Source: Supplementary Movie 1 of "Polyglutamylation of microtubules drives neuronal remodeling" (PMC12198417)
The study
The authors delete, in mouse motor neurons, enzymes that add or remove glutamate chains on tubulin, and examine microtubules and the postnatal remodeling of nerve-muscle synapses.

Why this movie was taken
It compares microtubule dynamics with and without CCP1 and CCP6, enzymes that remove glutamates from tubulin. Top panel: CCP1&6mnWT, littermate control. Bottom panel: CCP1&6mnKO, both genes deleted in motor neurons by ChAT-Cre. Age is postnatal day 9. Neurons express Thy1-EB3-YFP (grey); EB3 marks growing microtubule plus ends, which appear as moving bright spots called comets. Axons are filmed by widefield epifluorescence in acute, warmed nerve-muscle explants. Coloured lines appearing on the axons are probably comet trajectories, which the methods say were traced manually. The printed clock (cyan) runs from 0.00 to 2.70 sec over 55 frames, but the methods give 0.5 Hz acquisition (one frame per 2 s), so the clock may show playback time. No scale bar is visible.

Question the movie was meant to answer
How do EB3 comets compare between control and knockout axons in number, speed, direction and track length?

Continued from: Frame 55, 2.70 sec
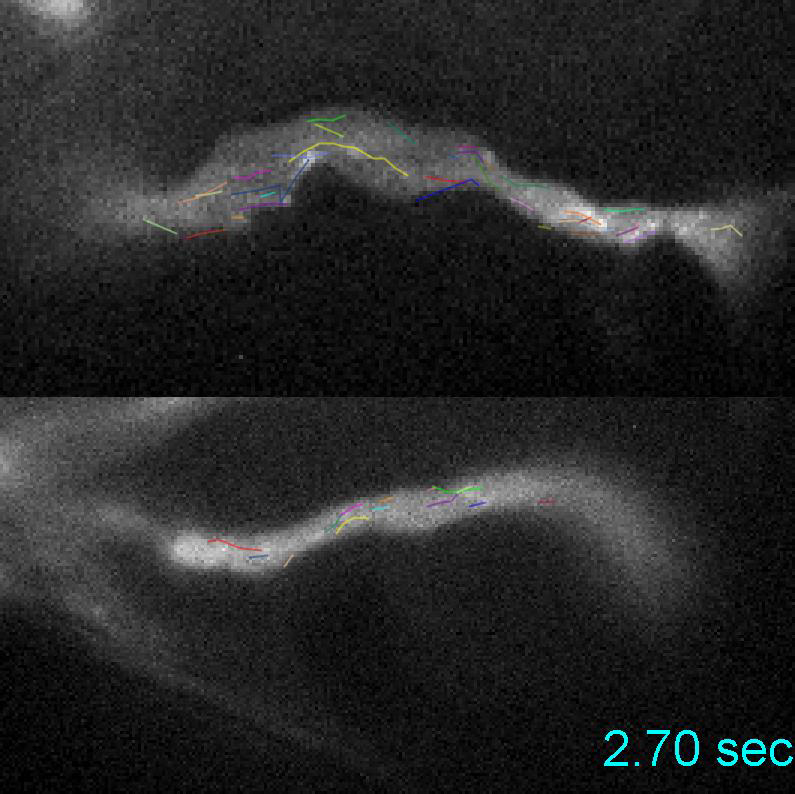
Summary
Motor axons rely on microtubules for transport and branch support, and EB3 marks the plus ends while they grow. CCP1 and CCP6 shorten the glutamate chains on tubulin, which in other work promote severing by spastin and katanin in vitro (PMC11695996).

In the control axon, growth starts repeatedly at the bends, the narrowing and the thinner stretch (clock 0.20 to 2.70, about 100 s at 0.5 Hz). Most runs are short. The longest passes round the upper bend between 1.00 and 1.85, and near the lower bend new ends follow paths used earlier. Some spots wait and then run, while others vanish.

In the knockout axon, plus ends also grow, with eight traced runs by 1.15. No new run is traced until 2.25, a lull of about 44 s in which one dim, untraced spot still advances (1.75 to 1.90), and then six short ones appear by 2.70. Traced comets move one way in each axon. Neither axon visibly breaks up or loses a branch, so the movie does not connect these dynamics to synapse remodeling.

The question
Partly. Control has about 34 traced runs by 2.70 and the knockout 14, but the control axon in view covers about 2.4 times the area. If both panels share one magnification, runs per area are nearly equal and runs per length differ about 1.4-fold, so the raw difference in number does not show that each microtubule array grows less often. Direction looks unchanged in traced comets, although no terminal is visible to define anterograde; the two spots seen running backward are both in the control panel. The longest control run is more than twice the longest knockout run, and knockout runs tend to be shorter, but the difference between these two axons is weak. Tip speeds on screen overlap (knockout roughly a fifth slower at the median) and cannot be given in real units without a scale bar. Knockout caps are clearly dimmer: a spot as bright as the strong control caps would stand out in either axon, so the EB3 pool hides only weak ones, though poorer focus could also dim them. One axon per genotype, focus drift and incomplete manual tracing mean that fewer or shorter comets in the knockout is suggested rather than proven.

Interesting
Growing ends in control repeatedly follow the same paths near the lower bend (0.85, 1.90). Neighbouring microtubules in a bundle, or one microtubule regrowing after partial loss, could explain this. The reuse is fairly certain, its cause is not. Dual labelling of EB3 and tubulin at super-resolution could separate them.

Knockout growth comes in clusters, with a traced lull from 1.15 to 2.25 and six runs by 2.70. Shared local conditions, such as available tubulin or severed ends that seed growth, could synchronise starts, but chance, blur between 1.95 and 2.10, or weak untraced caps could do the same. Confidence is low. Longer confocal recordings from many axons, tested against random timing, would help.

Two untraced control EB3 spots run against the main direction: one along the mid-length edge (0.25 to 0.55), and one in the thin side process, which moves toward the parent axon (0.70 to 0.90). The first may be one of the few reversed microtubules known from other axons (4-6% of comets in zebrafish sensory axons, PMC5397401). The second could be a reversed microtubule in a branch, or normal growth in an input that joins here. That the spots move is fairly certain, that they are growing ends is probable. Repeated z-stacks with tubulin and terminal markers would tell.

